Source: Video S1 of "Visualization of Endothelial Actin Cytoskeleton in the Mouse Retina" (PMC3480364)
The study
The authors use transgenic mice carrying Lifeact-EGFP, a short actin-binding peptide fused to a green fluorescent protein, driven by a promoter intended to be active in all tissues. They examine which cells of the vascular system express it, in retina, skin and skeletal muscle, and how useful it is for imaging filamentous actin there.

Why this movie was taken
It is the live-imaging part of the survey. The cremaster muscle of an anaesthetised Lifeact-EGFP mouse was surgically opened, spread on a microscope stage and superfused with warm buffered saline; this muscle is an established model for watching leukocytes and vessel walls. The view shows postcapillary venules in a single panel, by epi-fluorescence with a 20x water-dipping objective. Green is Lifeact-EGFP (filamentous actin in cells that express it); no other marker is described. A title is printed on the frames, and labels with arrows appear on some, including "Endothelium" on the first. Frame interval, duration and scale are not given.

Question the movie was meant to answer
Which cells at and inside the venules can be seen with Lifeact-EGFP in the living animal, and how do they behave?

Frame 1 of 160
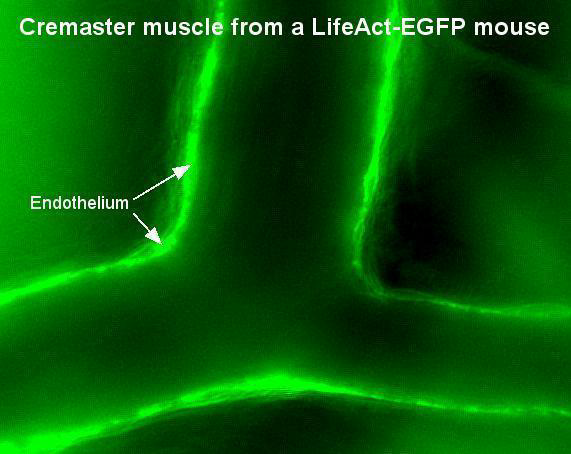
Three postcapillary venule segments meet here in a living cremaster muscle, a junction where blood leaving the capillaries is gathered toward larger veins. Each is lined by a single layer of endothelial cells, whose cortical actin and stress fibres brace the wall against flow and hold cell junctions together. Lifeact-EGFP marks that filamentous actin, and the labelled endothelium outlines all three limbs as continuous bright lines. The lines are strongest where the wall is seen edge-on, because the light path then crosses more labelled cell, so brightness here is not a simple measure of actin density. Fine parallel strands along the outer wall and around the branch corners may be actin bundles in endothelium or in adjacent pericytes; with one marker I cannot separate them. The diffuse signal outside the vessels probably comes from out-of-focus muscle and connective tissue.

Postcapillary venules are also the main site where leukocytes roll, adhere and cross the wall, and surgical exposure alone is known to provoke rolling. The movie asks whether those cells carry enough reporter to be followed. For now the lumen is dark, with no distinct cell resolved in the blood or on the wall. The walls look smooth and open, and flow cannot be judged from one frame.

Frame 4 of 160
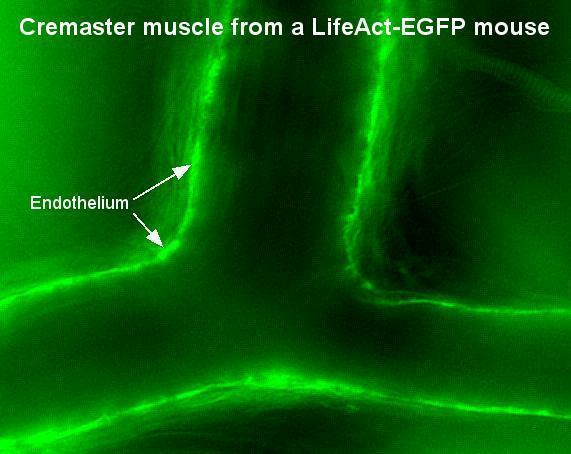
The focal plane appears to have moved through the vessel, so these frames show more of the wall's architecture rather than a response by it. Strands sharpen along all three limbs at once while the upright limb looks slightly narrower, as expected when focus leaves the widest level of a tube. Constriction is less likely: postcapillary venules have little smooth muscle, and the horizontal vessel keeps its width.

At this level the wall resolves into several lengthwise actin strands, probably endothelial stress fibres and junctional actin seen more obliquely, with a possible pericyte contribution. Near the right-hand branch corner, the luminal edge becomes wavy with small projections. These may be cell borders or wall folds, and nothing shows them to be active protrusions.

Outside the vessels, a strand now shows fine cross-banding, suggesting sarcomeric actin in a muscle fibre, although a small vessel wrapped by mural cells could look similar. No leukocyte is resolved yet.

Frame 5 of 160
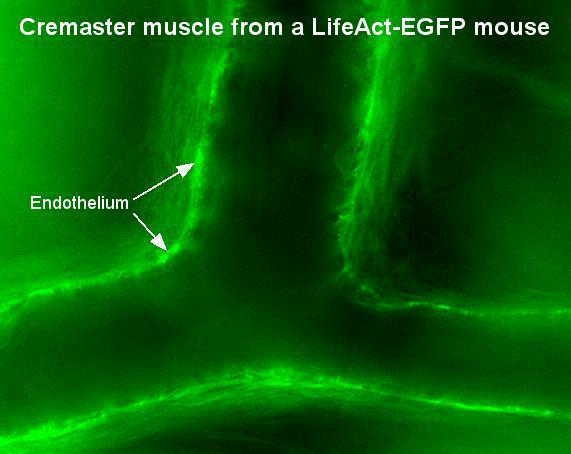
The vessel wall is still being sampled at a new depth, with no sign that it is contracting. Both sides of the upright venule lie closer together and break into finer strands, while the cross-banded strand outside the vessel blurs away. A focus shift along a curved wall explains both changes at once; active narrowing would not by itself defocus tissue beyond the vessel.

The new plane shows two actin arrangements. Long bundles run with the vessel axis, probably endothelial stress fibres aligned with flow. Along the luminal edge of the right wall, short oblique strands now form a comb-like fringe over a longer stretch than before, and similar short strands cross the wall opposite the branch. These could be junctional actin at serrated endothelial borders, or transverse pericyte processes seen where the wall curves over the lumen. Their appearance with refocusing argues against newly formed protrusions. Within the upright lumen a very faint patch now stands out from the dark background; it could be a blood cell held near the wall or defocused wall actin, and one frame cannot tell which.

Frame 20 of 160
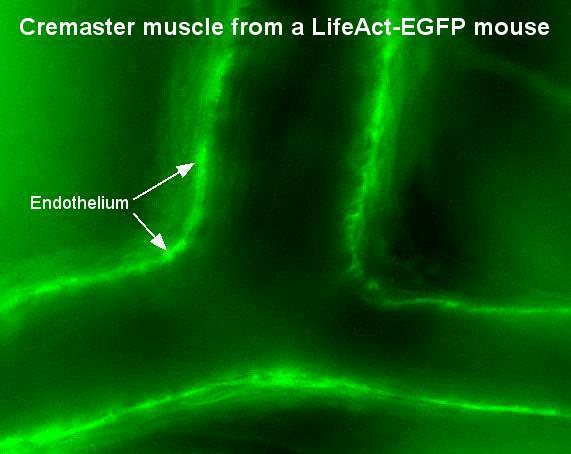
A cell, probably a leukocyte, passes along the wall of the left limb, the first sign of traffic in this venule. A pale bulge on the luminal side of the upper wall shifts away from the junction by roughly one leukocyte diameter per frame around frames 10–13, is clearly rounded in frame 13 and is gone in the next. That speed and closeness to the wall fit rolling, and its direction suggests that blood leaves through the left limb. The faint patch in the upright lumen, by contrast, keeps its place, as an arrested cell or fixed wall structure would.

The wall itself keeps a stable actin architecture. The short oblique strands on the right wall hold their sites as focus wavers, then soften into a more continuous line, which favours fixed junctional actin or pericyte processes over active protrusions. The upright lumen looks about 7% wider from frame 15, but mainly because its right edge moves outward just as the fringe softens, so refocusing explains it better than dilation.

A faint rounded outline on the luminal side of that wall recurs at one spot. It could be an adherent leukocyte or endothelium bulging over its nucleus; it shows no rolling or crawling.

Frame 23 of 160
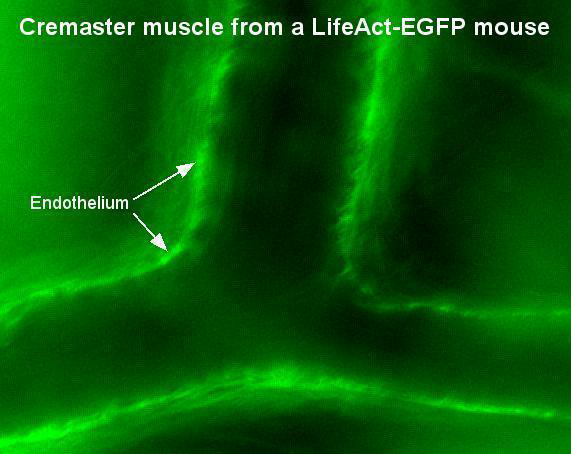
The venule wall again shows no contraction or remodelling; the plane of focus first sharpens on it, then passes to a level where the wall curves over the lumen. In the current frame the right wall of the upright limb lies further inward and its comb of short oblique actin strands extends higher. The banded strand outside the vessel blurs at the same moment, and the far wall of the horizontal venule stays put. This repeats the earlier refocusing, so the strands look like a fixed sheet of wall actin sampled at another depth, though endothelial borders and pericyte processes remain indistinguishable.

The faint rounded outline on the luminal face of that wall stays at one spot while focus is sharp, then is lost as it softens. Its rim encloses a darker centre, which fits either cortical actin of a firmly adherent leukocyte or endothelium bulging over a nucleus. Its disappearance with defocus is not evidence of detachment or transmigration.

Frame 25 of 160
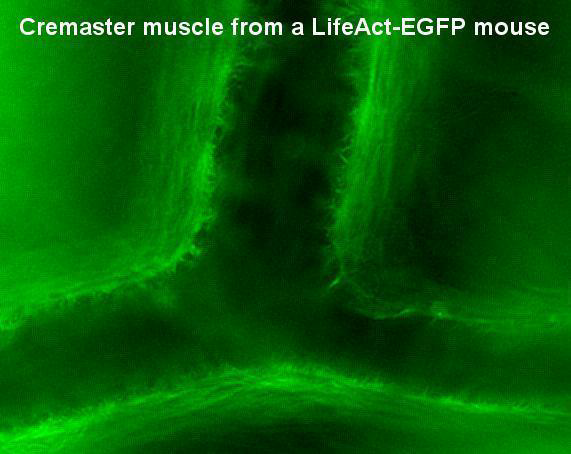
The venule wall now shows two actin layouts at right angles around the whole junction, most likely because focus has reached a level where the tube curves over or under its lumen. Lengthwise bundles spread into broad bands, consistent with endothelial stress fibres aligned with flow, while short, nearly transverse strands fringe the luminal edge. Seen earlier mainly on the right wall, this fringe now also lines the left wall and the far wall of the horizontal venule.

The inner edges sit slightly closer together, but the outer lengthwise strands do not follow them inward, which argues against contraction. Such a widespread fringe, sharpening together on all limbs, suggests a general feature of the wall rather than local protrusions. Its transverse direction fits encircling pericyte processes, though serrated endothelial junctions remain possible.

The faint patch in the upright lumen has become rounder and clearer at its old site as focus shifts, which makes a cell held in place against the wall, perhaps a leukocyte, more likely than blurred wall. Other diffuse patches remain unidentified, and the earlier rounded outline cannot be identified at this level.

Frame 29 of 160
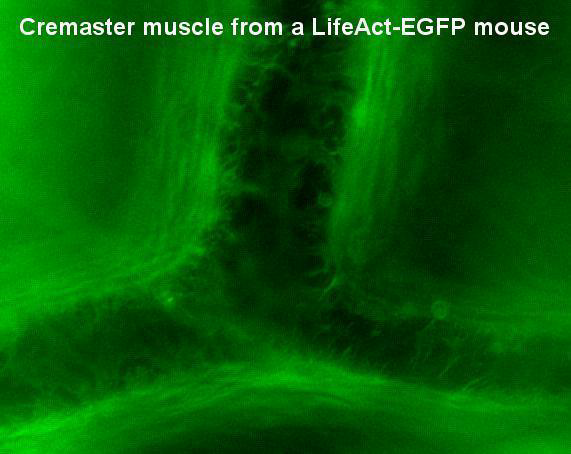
A rounded cell, probably a leukocyte, is held inside the upright venule. In frames 26–27 it resolves as a compact pale disc at the site where a faint patch has persisted, about one sixth as wide as the lumen looked at its widest. It keeps its place, as a firmly adherent cell would, and fades only as focus leaves it. Its signal is weak beside the wall, so either it carries little reporter or it has little dense actin.

The wall shows no contraction. Focus moves onto its curved face, where the short fringe gives way to curved, branching strands reaching inward from both sides of the upright limb and enclosing dark gaps; similar strands appear over the right part of the horizontal venule. The lengthwise bundles blur but hold their positions. This open pattern strengthens the case for pericyte processes wrapping the endothelium, though endothelial borders are not excluded without a second marker.

On the wall just beyond the right branch corner, a bright spot opens into a stationary ring, about two thirds the diameter of the rounded cell. It could be a leukocyte or a mural cell body. A still smaller profile, about half the diameter of that cell, appears beside the right wall of the upright limb. Neither moves.

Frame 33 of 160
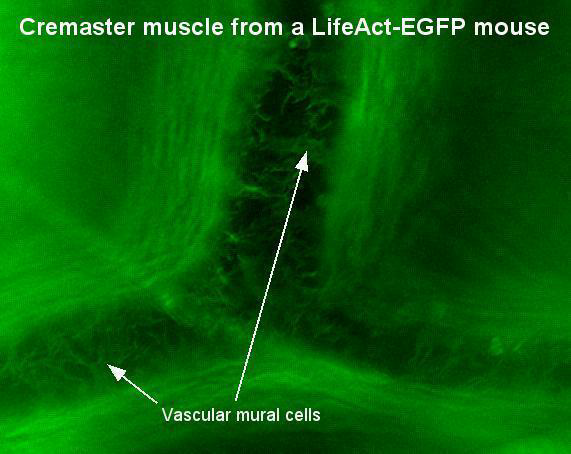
The venule's outer coat is now in view: a loose mesh of mural cells, probably pericytes given the vessel type, wrapping the endothelium. The authors' label points to the branched strands in both the upright limb and the left part of the horizontal venule. This favours the pericyte reading of the earlier fringe over serrated endothelial junctions, although with one marker the identification rests on shape and position.

Short, branching processes sharpen, blur, then sharpen again nearer the midline of the upright limb, with dark gaps between them. Focus moving along the curved wall explains this better than growth, so the processes lie over or under the lumen rather than in the blood. In other cremaster studies, neutrophils leave venules through gaps between pericytes; no cell is seen crossing here.

Both rounded outlines fade as focus shifts, which does not show detachment. A small bright cluster appears over the right part of the horizontal venule; its identity is unclear.

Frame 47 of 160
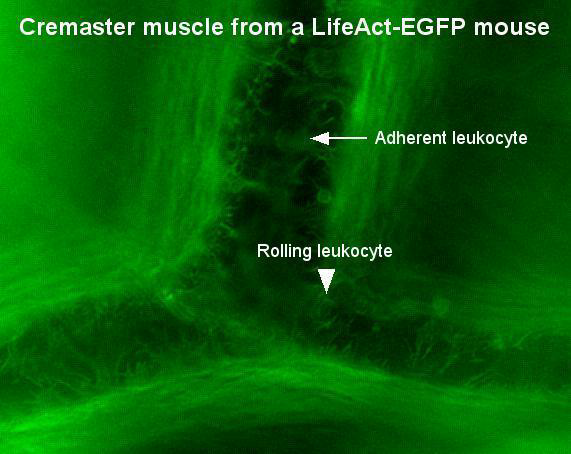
The venule is now presented as a site of leukocyte recruitment: the authors mark one adherent and one rolling cell, the rolling one near the right branch corner. In other cremaster studies, surgical exposure of the muscle induces P-selectin-dependent rolling (PMC3102115), and activated leukocyte integrins then hold cells firmly on ligands such as ICAM-1. This movie shows neither molecule.

The adherent label points to the site where the compact rounded cell was seen several frames ago. In the planes shown here it is only a poorly bounded patch mixed with strands of the mural coat, but its return at one place fits arrest. At the rolling label there is a faint profile, and too few frames to establish its path, so rolling rests on the label for now.

The two smaller rounded profiles, beside the right wall and beyond the corner, reappear in place whenever focus returns. Both are stationary, but they are clearly smaller than the rounded cell at the adherent site, so a mural cell body or process is at least as likely as a leukocyte. The mural mesh sharpens over the lumen, then retreats to its edges as focus moves back inward; the coat itself shows no remodelling.

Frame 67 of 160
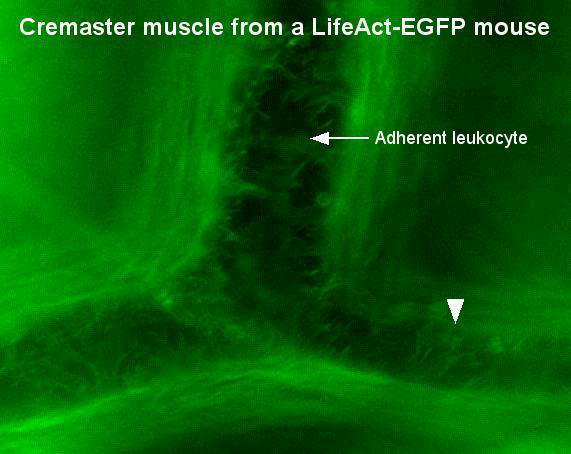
Leukocytes are travelling along the horizontal venule into the left limb, and more of them than the authors mark. The marked cell is visible as a pale rounded body under its arrowhead as it goes from the right branch corner, across the junction and out through the left limb. An unlabelled rounded cell moves ahead of it the same way, leaving by about frame 52, and a fainter patch probably follows around frames 59–61. A second marked cell then enters at the far end of the right limb and advances toward the junction. The shared direction agrees with the earlier passage along the left limb's wall, so blood probably flows from the right limb to the left.

Repeated passage along one route, by roughly one to two cell diameters per frame, fits rolling, in which selectin bonds form at the front and break at the rear as flow pushes the cell; without frame times it cannot be told from slow free flow. The first marked cell covers more ground per frame past the junction, perhaps from added inflow or irregular bonding.

The labelled adherent cell sharpens into a disc at the same spot around frames 54–56, which supports arrest while others pass. The small profile beside the right wall also stays put. The mural mesh sharpens and softens with focus, without remodelling.

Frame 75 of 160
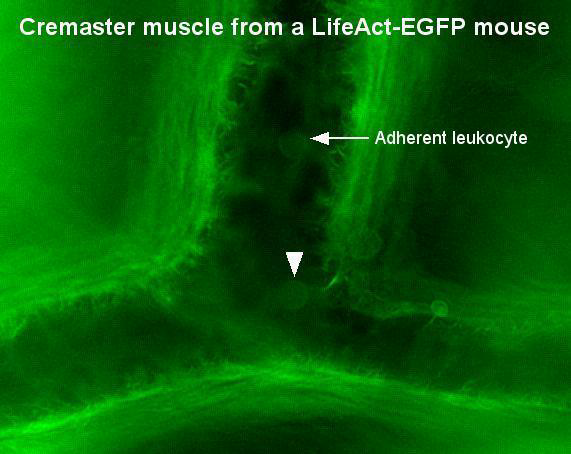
The second marked leukocyte continues along the right limb into the junction, consistent with rolling under flow. It advances at every step but unevenly, with shorter steps near the branch, and rounds the right corner toward the mouth of the upright limb. Hugging the near wall is what a rolling cell would do, and the slower steps could reflect weaker shear where streams meet, or irregular making and breaking of selectin bonds. Its final route is not yet settled.

With focus back inside the lumen, this cell appears in the last frames as a clear, if pale, rounded profile directly under its arrowhead, so its path does not rest on the label alone. The labelled adherent cell has a similar size and dim signal at its recurring site, which supports both being leukocytes, one moving and one arrested. The mural mesh sharpens, then gives way to a fringe at the edges, again a focus effect.

The small bright ring beyond the right corner stays put and sharpens together with fine strands apparently joined to it. That attachment, and a diameter about two thirds that of the two leukocytes, make a pericyte body more likely. A larger rounded outline within or behind the adjacent wall, close to leukocyte size, remains unidentified.

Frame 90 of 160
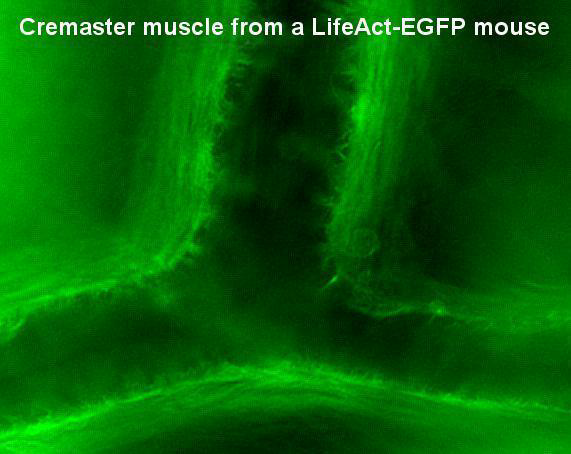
The second rolling leukocyte crosses the junction and leaves through the left limb, so its earlier drift toward the mouth of the upright limb was a detour and not a turn into it. The pale rounded cell can be followed beneath its arrowhead until it passes out of view. It creeps by roughly a quarter to two thirds of its own diameter per frame in the junction, then moves by more than one diameter per frame in the left limb.

The first marked cell also moved faster past the junction. That repetition favours a local cause over chance bond breaking: the upright limb probably joins its blood to the stream here, raising shear downstream, although flow in that limb is not seen directly. In frames 76–77 an unlabelled pale patch also appears along the upper wall of the left limb; if it is one cell, it moves more than two diameters in a single frame, so speeds differ between cells.

The adherent leukocyte keeps its place while the others pass, and a faint patch remains there after its label is removed, supporting firm arrest. The rounded outline in the adjacent wall also stays put. Beyond the corner, the small ring shrinks to a bright point on its strand, probably through refocusing.

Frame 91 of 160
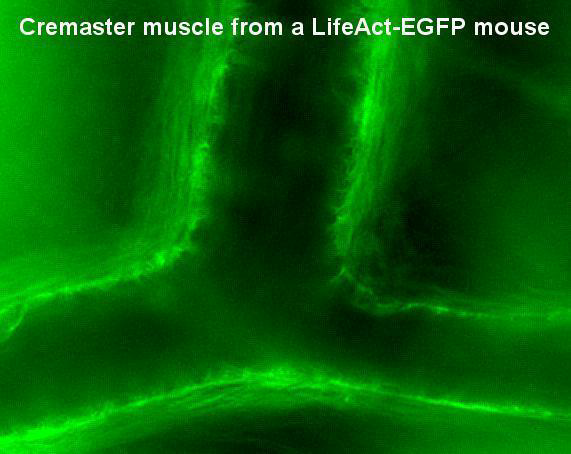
The venule shows no real dilation here; focus has moved in one step toward the vessel's widest level, where the endothelium is seen nearly edge-on. The luminal edges of the upright limb lie slightly further apart, and the far wall of the horizontal venule shifts outward. At the same time, the broad lengthwise bands condense into thinner, brighter lines and much of the transverse fringe fades. Relaxation of the wall would not by itself change which actin layer is sharp.

At this level, a thin-rimmed oval profile bulges into the lumen from the upper wall of the left limb, where only a blurred bright clump was visible just before. A similar oval was present at the same place near the start of the movie, at comparable focus (about frames 14 and 24). It is therefore a lasting feature, probably endothelium raised over a nucleus or a fold of the wall, and less likely a newly arrived leukocyte.

The rounded outline in the wall near the right corner fades with its plane, so its loss is not evidence of migration. No rolling cell can be followed in this step.

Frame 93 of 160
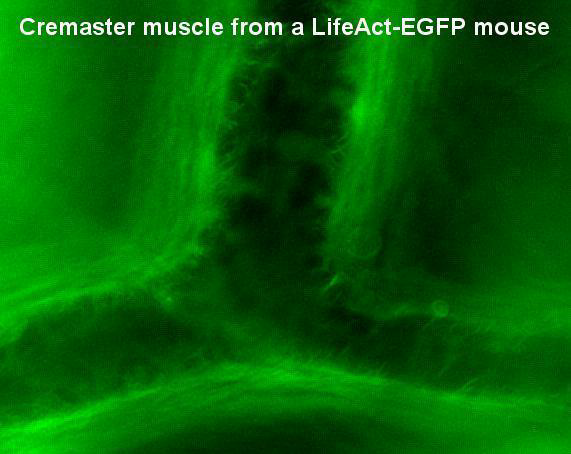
The venule has not constricted: in one step, focus has returned from its widest level to the curved face, where the mural coat reaches over the lumen. Short, branched processes, probably pericyte, reappear along both sides of the upright limb and over the right part of the horizontal venule, while the endothelial edge loses its sharp line. This repeated return of the same layout supports a fixed coat around the endothelium, since newly grown processes would be unlikely to appear along all the limbs at once.

The small ring beyond the right corner and the rounded outline in the adjacent wall come back at their old sites, so neither had migrated when lost from view. Both remain unidentified. The oval profile in the left limb now blurs, which does not show detachment. Over the upright lumen, a faint patch holds its place and becomes clearer, fitting an arrested leukocyte close to the wall, although out-of-focus mural or endothelial cell body is possible. No rolling cell is resolved.

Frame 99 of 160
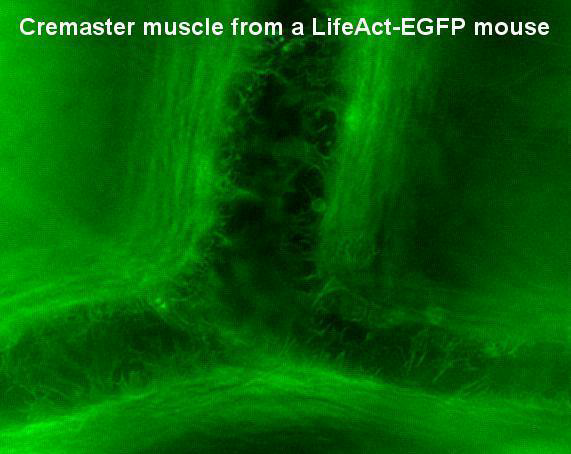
The mural coat holds its shape around all three limbs, with no sign of growth or contraction. In one step focus moves further onto the curved face, and branched processes appear across the upright lumen and both horizontal limbs. They then keep the same forks, loops and dark gaps, apart from brief softening. Protrusions extending into blood would not appear together and then stop, so these are probably fixed pericyte processes, with gaps that remain possible low-resistance exit sites; no cell is seen using one.

The small rounded profile beside the right wall stays put and sharpens in the same plane as the mesh. That depth, and a diameter about half that of the labelled leukocytes, suggest part of a pericyte rather than a whole leukocyte in the lumen, though a small cell under the coat is not excluded. The faint patch over the upright lumen stays diffuse and looks more like a crosswise band, as expected if a mural process overlies the adherent cell and focus now favours the process. No rolling cell is resolved.

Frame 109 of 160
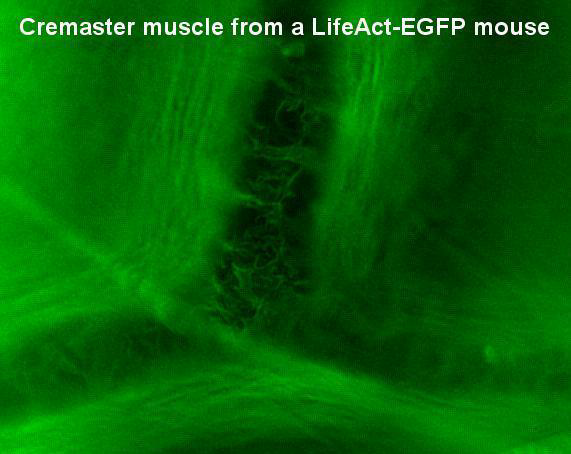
The mural coat closes over the upright venule as a nearly complete net, because focus has jumped to the crown of the tube. Within the last two frames thin, forked processes come into view from wall to wall, enclosing dark gaps. Growth that fast across the whole limb is implausible. The dark strip narrows as expected near the top or bottom of a cylinder, so this is not constriction. The net fits pericyte processes linked around the endothelium. The horizontal limbs' mesh blurs, so their coat probably lies at another depth.

Two structures share one site over the upright lumen. In frame 106, with focus deeper inside, the arrested leukocyte stands out as a compact disc; at the crown the crosswise band resolves into mural strands lying over it. The cell is therefore still attached, and stays unlabelled but visible whenever its plane returns.

The small profile beside the right wall is lost with its plane. A straight oblique strand crosses the left limb, probably outside it: capillary, nerve or connective tissue. No rolling cell is resolved.

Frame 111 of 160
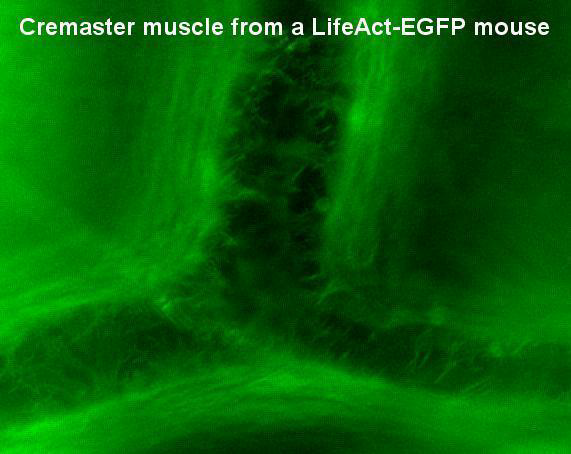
The venule's mural coat keeps its form: focus drops in one step from the crown of the upright limb to its flanks. The net over the midline vanishes while branched processes sharpen along both sides and the dark strip widens, as a deeper slice through a cylinder would show, so neither retraction nor dilation is needed. The coat of both horizontal limbs sharpens at the same moment, supporting the idea that these limbs lie at a different depth.

The small rounded profile returns at its old site beside the right wall, now a crisp ring among the flanking processes. It is therefore stationary and close to the wall, either a leukocyte or part of a pericyte. The crosswise band persists as a blur where mural strands were sharp before, so it is probably those strands out of focus; the arrested leukocyte beneath cannot be distinguished.

In the last step the processes soften into similarly slanted streaks on several limbs, probably tissue motion or defocus rather than actin realignment. No rolling cell is resolved.

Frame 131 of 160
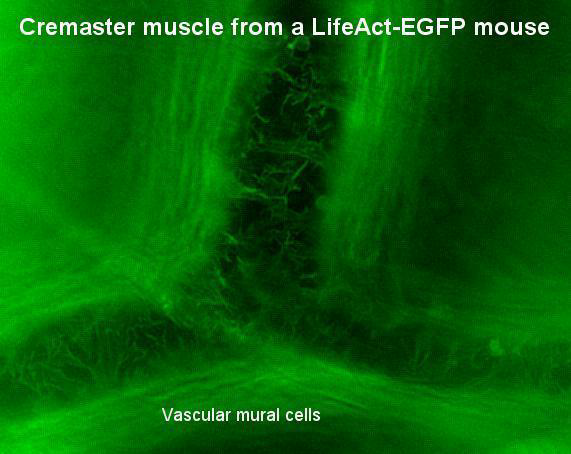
The upright venule's mural coat comes back into view as a net spanning the lumen, and the authors now label these "Vascular mural cells", supporting the earlier reading. Irregular, forked processes of this kind suit postcapillary pericytes better than the regular, parallel rings of arteriolar smooth muscle. Focus first sharpens the wall's flanks, then moves to the crown; once there, the same forks and gaps persist despite slight blurring, so nothing has grown or contracted. In other cremaster studies, inflammation can widen pericyte gaps used by neutrophils, but no widening or crossing is visible here.

The crosswise band resolves into strands again, confirming its mural part. The small profile beside the right wall sharpens with the flanks, then blurs in place, so it remains stationary and unidentified. Over the right limb, the bright cluster becomes a compact, lobed body at the crown plane, perhaps a pericyte body or perivascular leukocyte. The left limb's mesh is now fairly sharp alongside the upright net, so my earlier depth separation applies less to that limb.

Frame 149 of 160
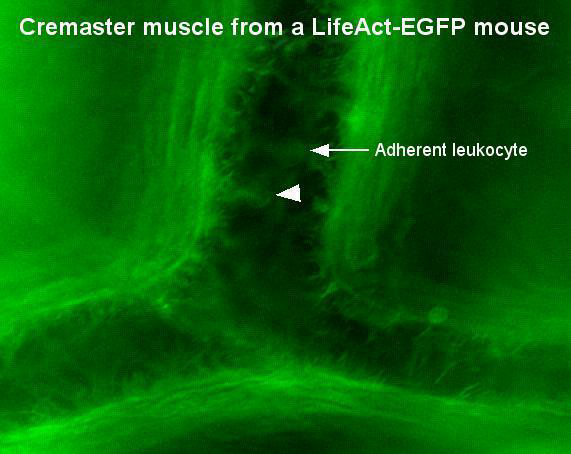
A leukocyte comes down the upright venule, passing beside the arrested one. From about frame 141 a pale, blurred patch moves steadily along the lumen toward the junction beneath the mural net. Between frames 142 and 148 it covers only about a third to a half of a leukocyte diameter per frame on average, slow enough for rolling. In the last frame the authors' unnamed arrowhead picks it up. This is the first direct sign that blood in the upright limb flows toward the junction.

The adherent leukocyte is labelled again once focus drops inside the limb, at the site marked before. It has moved only as far as the surrounding tissue, and another cell passes while it stays, so firm, probably integrin-mediated adhesion fits well. Mural strands crossed the same spot one plane higher, so part of the patch may be their blur.

Until the last step the net over the crown keeps the same forks and gaps as it blurs and sharpens, so the pericyte processes are not remodelling. It disappears as the dark strip widens and short processes fringe the flanks. The small profile beside the right wall stays put. Beyond the corner, the ring returns as a rounded body apparently joined to a strand, favouring a pericyte body.

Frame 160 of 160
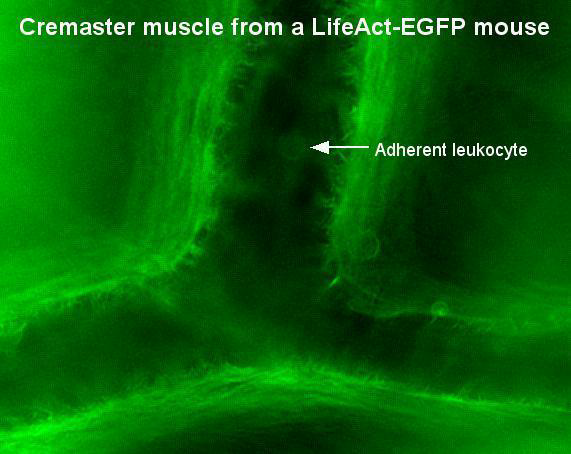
A leukocyte rolls out of the upright venule and into the left limb: the cell that was coming down the lumen is visible as a rounded body beside the authors' moving arrowhead. It descends along the left side of the upright limb at about one diameter per frame, rounds the corner close to the wall, and takes its longest steps in the left limb before the marker is removed. This route shows that the upright limb drains into the left limb, as the right limb does, and supports the idea that combined inflow raises shear downstream.

The adherent leukocyte stays put as the other departs, and is a dim disc with a faint rim whenever focus lies inside the lumen. It is similar in size to the rolling cell, about one sixth of the lumen's greatest apparent width. One venule thus holds an arrested and a rolling cell, presumably gripped by different bonds. Both are far dimmer than the wall, so Lifeact-EGFP shows endothelium and mural cells well but leukocytes only weakly here. The rounded outlines near the right corner return in place, still unidentified.

